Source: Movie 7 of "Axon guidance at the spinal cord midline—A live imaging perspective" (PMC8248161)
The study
The authors culture the intact spinal cord of chicken embryos and film single axons of dI1 commissural neurons as they navigate the floor plate, the intermediate target at the ventral midline.

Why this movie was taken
It is an example from the description of growth cone shape at the floor-plate exit site, in cords without gene knockdown. Cords were electroporated in ovo on one side at stage HH17-18, dissected at HH22 and imaged from the ventral side by spinning disk microscopy. Math1-positive dI1 axons carry membrane-bound (farnesylated) tdTomato, shown in inverted grey, so labelled axons are dark. Single panel, rostral up. The dashed line marks the floor-plate boundary at the exit site; black arrowheads mark growth cones. The printed clock runs from 3.00 to 6.00 h; the general recording interval was 15 min. Scale bar 10 µm. The objective is not stated for this movie. The file number does not match the movie number, but the caption and frames agree.

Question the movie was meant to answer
How do the shape, filopodia and growth direction of individual growth cones behave over time at the floor-plate exit site?

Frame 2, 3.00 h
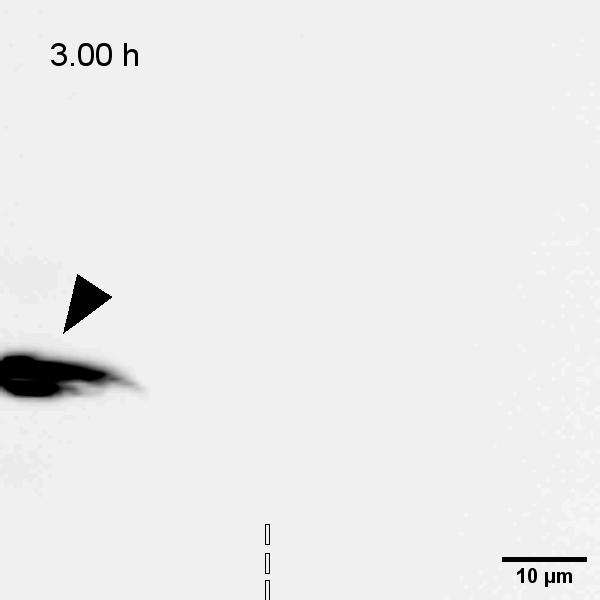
A dI1 commissural axon is crossing the floor plate, the strip of ventral midline cells that serves as its intermediate target, and is approaching the contralateral exit. Membrane-bound tdTomato outlines the growth cone, whose actin-rich filopodia and lamellipodia sample cues while microtubules consolidate the axon behind. From other work, floor-plate attractants and adhesion molecules bring these axons in; Slit signalling limits their exploration during crossing (PMC7775108) and contributes to exit (PMC10617602), and in chick Shh repulsion and a Wnt activity gradient then help turn them rostrally along the border (PMC5831768). The movie asks how an unperturbed growth cone changes shape, filopodia and heading where it must make that choice.

At 3.00 h the growth cone is still inside the floor plate. A faint leading process ended about 25 µm short of the exit at 2.75 h and now ends roughly 14 µm short, pointing toward the exit and slightly caudal, so there is no rostral bias yet. The body is elongated across the midline and narrow rostrocaudally. The ventral view hides depth: in other cords of this study, growth cones in the floor plate put out filopodia dorsoventrally, so this cell may be a sheet seen edge-on rather than a thin, quiet one. A shorter lobe on its caudal side could be part of the same growth cone, a transient split of the kind described in other cords, or a second, fasciculated axon; the saturated label does not separate them. The territory beyond the exit contains no clearly labelled axon.

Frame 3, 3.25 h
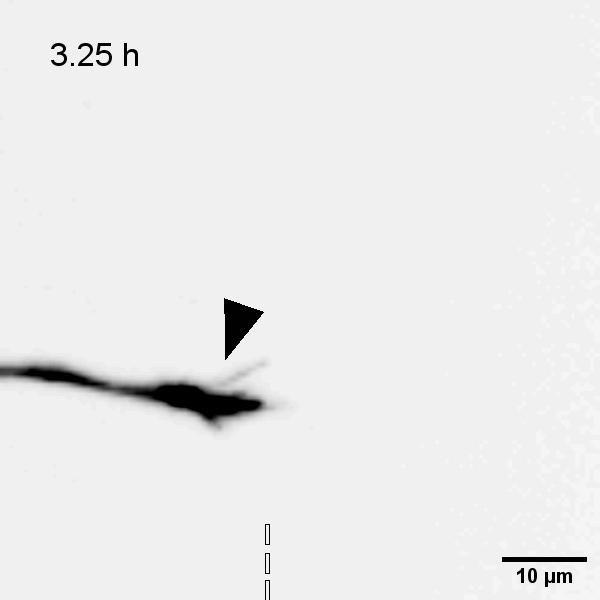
The growth cone has reached the floor-plate exit and begun sampling both sides of its path. Its dense front advanced about 18 µm in 15 minutes and now sits at the boundary, with a faint leading process probing roughly 3 µm beyond. Such fast progress suggests strong forward actin protrusion and little inhibition along this final stretch, though tissue drift could contribute.

The growth cone remains elongated, but it now extends a thin filopodium about 6 µm long, rostrally and toward the exit, and a short spike caudally. These filopodia probably compare local adhesion and guidance cues; the longer rostral one is not yet a turn, because the main body still points straight across the border.

The axon consolidates behind it as a narrow shaft. The earlier side-by-side lobes are no longer visible, favouring a single growth cone, but a swelling on the trailing shaft could be either a varicosity or a following axon's growth cone.

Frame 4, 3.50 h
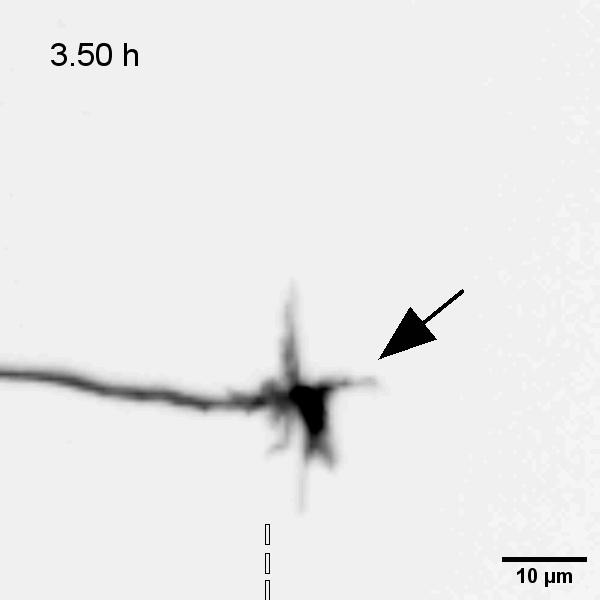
The growth cone has crossed the exit boundary and changed from a narrow, advancing form into one spread along the rostrocaudal axis, the axis on which it must now choose. Its dense body lies about 3 to 7 µm beyond the border, and the front of that body has moved roughly 8 µm, less than half the previous step. Slower advance with protrusion in several directions suggests that actin assembly is no longer focused on one leading edge, probably because the cell is comparing new cues. Part of the broadening may be reorientation rather than growth: side views in another cord of this study show growth cones extending dorsoventrally just before exit and rostrocaudally just after it, and this ventral view cannot separate the two.

A rostral process about 12 µm long, a thin caudal filopodium and a forward filopodium about 6 µm long now probe almost at right angles. Most of the dense body and a forked lobe point caudally, so no rostral turn has been chosen.

Behind it, the shaft is thin and even. The earlier trailing swelling is gone, favouring a transient varicosity, although a follower that caught up remains possible.

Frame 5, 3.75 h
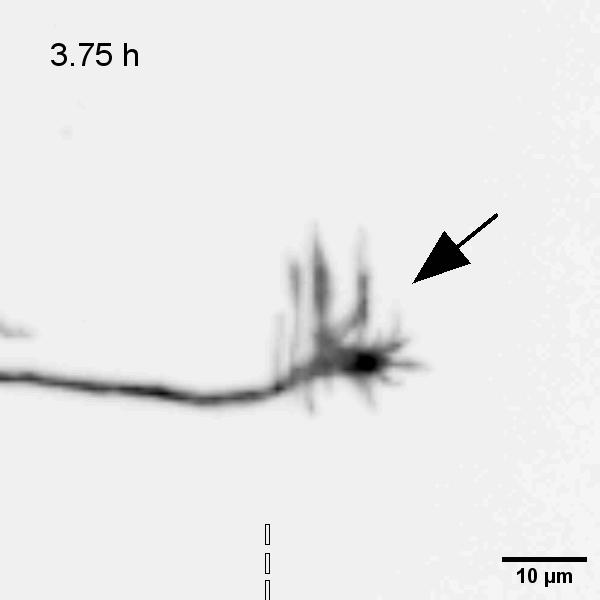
The growth cone has shifted its exploration strongly toward rostral, the first clear directional bias, although it has not yet turned. The caudal lobe and long caudal filopodium are gone, leaving only short caudal spikes of about 4 µm, while several roughly parallel rostral filopodia now reach about 9 to 15 µm. The dense core, now about 12 µm beyond the floor-plate border, has moved roughly 6 µm outward and 5 µm rostrally, and the distal axon bends the same way. Forward filopodia still fan straight ahead.

This asymmetry suggests that caudal protrusions were withdrawn while rostral ones were favoured. In chick, graded Shh repulsion from caudal levels and Wnt attraction could bias actin in this way, but the movie does not test them. Some rostral filopodia arise from the neck behind the core, so a longer stretch of membrane is sampling.

A faint labelled process has also appeared in the floor plate, possibly a following axon.

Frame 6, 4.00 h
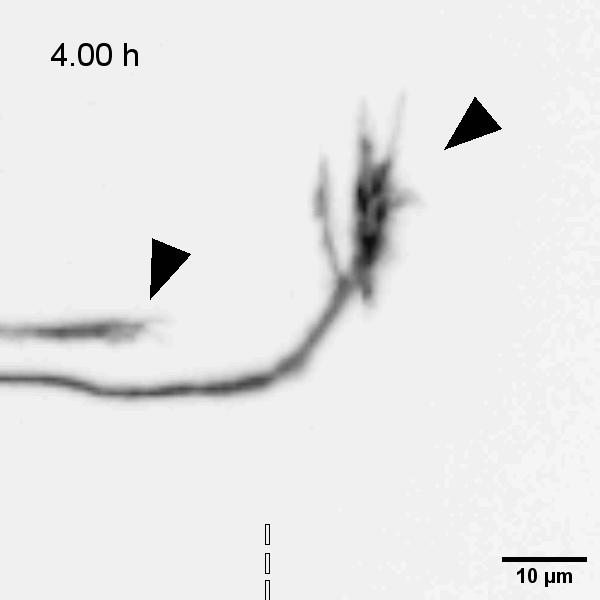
The growth cone has turned rostrally, converting the bias at 3.75 h into directed growth along the floor-plate border. Its dense core moved about 14 µm rostrally with almost no further outward advance, and the distal axon now bends smoothly at the exit. The new body is elongated, about 20 µm by 4 µm, with two long rostral filopodia, one short outward process and a small caudal spur.

The body lies where the outermost long rostral filopodium stood, so that protrusion probably adhered, filled with cytoplasm and was invaded by microtubules, though the 15-minute gap hides this. A thin process from the neck, about 15 µm long with a swelling, may be another rostral filopodium that was not selected. Most other forward filopodia are gone, so sampling has narrowed.

The faint process is now clearly a second axon, its slim growth cone having advanced roughly 13 µm to about 15 µm short of the exit. It runs separately from the first, so close fasciculation is not guiding it here.

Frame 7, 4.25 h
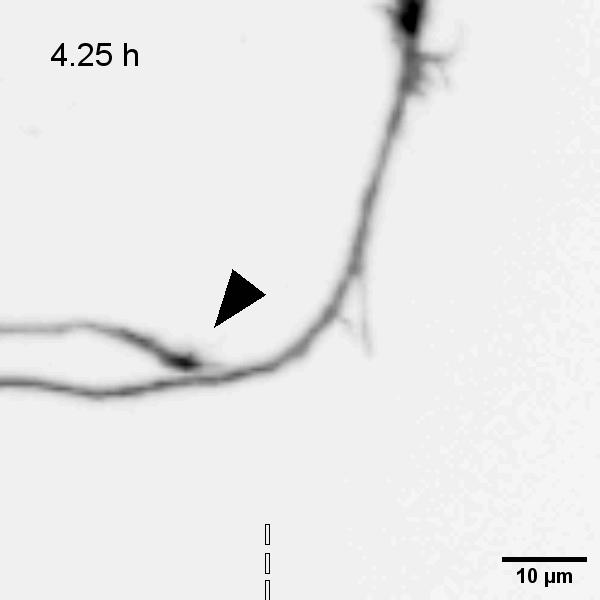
The first axon is now committed to rostral growth and is extending fast along the floor-plate border. Its dense growth cone has advanced at least 23 µm in 15 minutes to the edge of the field, well beyond the 14 µm of the turning step, so the slowdown seen at the exit is over. A slim shaft fills the path behind it and the bend at the border has moved only about 1 µm, suggesting that the turn is already consolidated. Filopodia still probe outward near the growth cone, while the unselected neck process is gone. Thin caudal processes, up to about 10 µm long, hang from the new shaft; they may be retraction fibres left at adhesions or new filopodia.

The second growth cone has veered caudally toward the first axon, becoming compact and advancing only about 7 µm, to about 8 µm short of the exit. Its faint leading process meets the pioneer's shaft in projection, so contact may now be steering it, although depth is unresolved.

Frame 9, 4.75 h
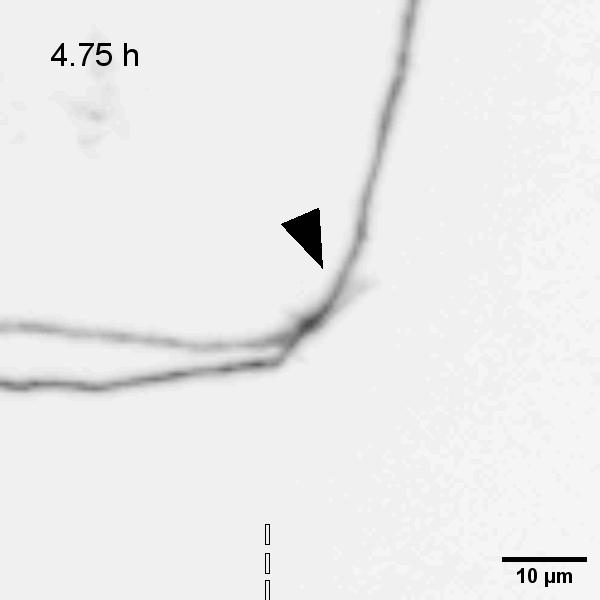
The second growth cone has left the floor plate and is crossing the pioneer's shaft diagonally, heading outward and rostrally. Its dense body first stretched toward the exit, advancing only about 4 to 5 µm by 4.50 h, while a leading process curved rostrally to about 3 µm past the border. It then moved roughly 11 µm and now lies about 5 µm beyond the border, overlapping the pioneer in projection. A faint leading process already emerges on the far side of the shaft, reaching about 13 µm beyond the border and diverging outward from the pioneer's rostral course, so the cell is not simply following it. Unlike the pioneer just past the border, it shows no large caudal lobe, only short side filopodia. Adhesion to the earlier axon could help it over this stretch, but depth is unresolved. The two shafts remain separate inside the floor plate, so any contact is local to the exit.

The pioneer's growth cone has left the field and its caudal processes are gone. Its smooth bend has sharpened into a corner just beyond the border, with a straighter shaft outside it. Tension against a local anchor could do this, as could the second growth cone pressing or pulling there, so the bend is still adjustable after its growth cone has passed.

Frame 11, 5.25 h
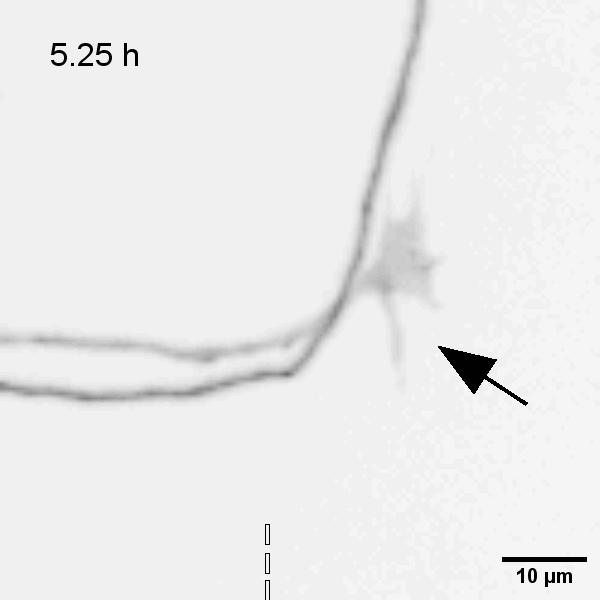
The second growth cone has passed the pioneer's shaft and has spread into a broad, exploratory form at its own choice point on the far side. By 5.00 h it had pushed outward along the faint process seen at 4.75 h, moving about 8 µm outward and 4 µm rostrally. It then slowed, shifting about 4 µm outward and rostrally, or about 6 µm once a small caudal drift of both shafts is allowed for. Meanwhile its body enlarged from about 30 to 50 µm² and is now roughly 9 µm across, centred some 16 µm beyond the border. Its membrane label is several times weaker than inside the floor plate at 4.50 h, more than the pioneer's shaft has faded, probably because the cell has flattened into a thin lamella facing the viewer.

Several rostral filopodia, short outward spikes and an 11 µm caudal filopodium now sample opposing directions, much as the pioneer did at 3.50 h. The body leans rostrally, but the turn is incomplete. Having crossed the pioneer instead of following it, the cell probably reads the rostrocaudal cues itself, although brief contact at the crossing could have contributed.

The pioneer remains a slim, consolidated axon. Its corner is sharp and now sits about 3 µm beyond the border, so the shaft is still shifting.

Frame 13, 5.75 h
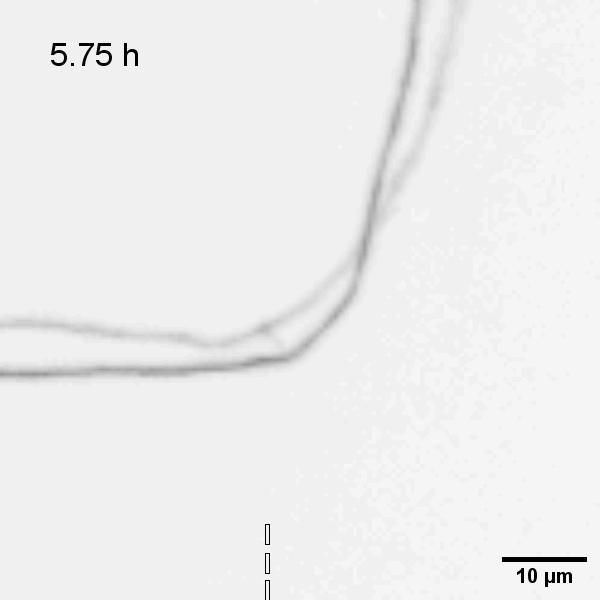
The second growth cone has completed its rostral turn and now grows rapidly along the floor-plate border. By 5.50 h its broad lamella had narrowed into a compact, forked body and moved about 15 µm rostrally but only 4 µm outward. It then left the field within 15 minutes, advancing at least 15 µm more, so the exit slowdown is over, as for the pioneer. The 11 µm caudal filopodium was gone by 5.50 h, but a shorter caudal process of about 5 µm trailed from the advancing body, so caudal protrusion did not stop at once.

Its new shaft crosses the pioneer about 11 µm beyond the border and then runs separately, up to 5 µm away. This supports independent reading of shared rostrocaudal cues, although contact at the crossing could still help. A small swelling there at 5.50 h, probably leftover growth-cone membrane, has largely been absorbed.

A thin process now bridges the two shafts at the border, close to where a small bump on the second shaft faced the pioneer at 5.50 h. It is perhaps a shaft filopodium; in cultured mouse olfactory axons such protrusions can reach and touch a neighbouring shaft (PMC5478281). The pioneer's corner at the border has eased, and a second bend has sharpened about 9 to 10 µm beyond the border, close to where the second axon joins it. Tension and adhesion are probably still adjusting the path, perhaps partly through pull from the crossing axon.

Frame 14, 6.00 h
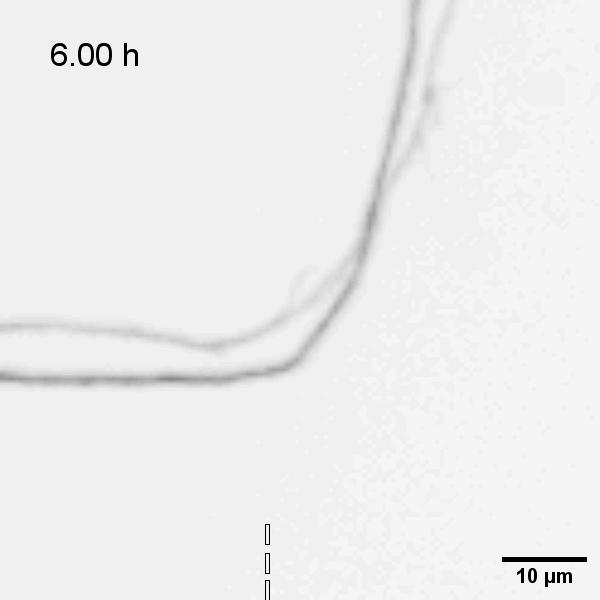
Both commissural axons have kept their rostral course past the exit, and the activity left in view is local remodelling of their shafts, with both growth cones out of the field. The second axon's thin bridge to the pioneer has gone, fitting a transient shaft filopodium. A faint, curved process about 4 to 5 µm long now rises rostrally from its shaft just beyond the border. Farther rostrally, a small swelling on the same shaft has become more distinct and carries short side protrusions. These are probably shaft filopodia and a varicosity of moving membrane, although a faint follower cannot be excluded.

The point where the shafts separate has moved about 2 to 3 µm rostrally, and beyond it the gap between them has narrowed from about 4 to 3 µm. This suggests limited zippering, which in cultured mouse olfactory axons reflects adhesion competing with shaft tension (PMC5478281), or simple straightening of the second axon. They remain separate rostrally, so fasciculation is still partial. The pioneer's outer bend is smoother, supporting continued adjustment.

Across the movie, both growth cones were narrow or compact inside the floor plate, broadened and sampled opposing directions beyond the border, then narrowed and sped up rostrally.

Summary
Commissural axons cross the floor plate, then choose a rostral course at its contralateral border. Growth cones probe with actin-rich protrusions, and microtubules probably consolidate the favoured direction. From other work, Slit signalling limits exploration inside the floor plate (PMC7775108) and contributes to exit (PMC10617602), and Shh repulsion and a Wnt activity gradient help turn the axons rostrally (PMC5831768); none of these is tested here.

The first growth cone approached narrow (3.00 h) and reached the border at 3.25 h. It slowed and broadened just beyond it at 3.50 h, with protrusions facing rostrally, caudally and forward and most of its body leaning caudally. Rostral filopodia dominated at 3.75 h, the turn was made by 4.00 h, and by 4.25 h the growth cone was advancing quickly toward the field edge. A second growth cone neared the pioneer's shaft inside the floor plate at 4.25 h, left the floor plate by 4.75 h while crossing that shaft, and broadened on its far side by 5.25 h. It narrowed and moved rostrally at 5.50 h and left the field by 5.75 h. By 6.00 h only the shafts were still remodelling.

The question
The movie answers clearly for shape in projection and heading in two growth cones, and partly for filopodia. Both cells were narrow or compact inside the floor plate (3.00 and 4.25 h), and both became broad beyond the border with filopodia facing opposing directions (3.50 and 5.25 h). Both then narrowed and grew rostrally (4.00–4.25 and 5.50–5.75 h). Each slowed while it was broad and sped up after turning, although the second also slowed once just inside the border (4.25–4.50 h). Long caudal filopodia disappeared around the turn, while rostral ones preceded the new heading in the pioneer at 3.75 h. Individual filopodial lifetimes cannot be followed at 15-minute intervals. Depth is hidden: side views in other cords of this study show dorsoventral protrusion in the floor plate and rostrocaudal spread after exit, so part of the broadening may be reorientation. Two axons in one cord show a repeated sequence, not its frequency or molecular cause.

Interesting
1. The second axon met the pioneer's shaft in projection, crossed it, and enlarged again before turning (4.25–5.25 h). It may read the exit cues itself instead of simply following. A second growth cone in another cord of this study also crosses an earlier shaft and broadens beyond it. I am confident of the path, less so of contact. Ablating the pioneer, or two-colour labelling with fine z-stacks, would test this.

2. The pioneer's body leaned caudally before turning rostrally (3.50–3.75 h), so early protrusion may be poorly biased, with selection following through withdrawal. The second cell leaned rostrally. In other cords of this study some growth cones also lean caudally, one splitting into rostral and caudal arms before growing rostrally, while another leans rostrally throughout, so the early lean is variable. Imaging every 30–60 seconds with an actin reporter, with and without Shh or Wnt perturbation, would test it.

3. The pioneer's smooth bend became a corner, which later eased as a second bend sharpened near the crossing with the second axon, long after the pioneer's growth cone had left (4.25–6.00 h). Shaft tension and adhesion, perhaps including pull from the second axon, may keep adjusting the path. The shape change is visible but the mechanism is a guess; the shared drift of about 2 µm shifts both shafts and does not by itself explain a new bend. Laser-cutting the distal shaft or the second axon and measuring recoil, with tissue landmarks labelled, would separate these.

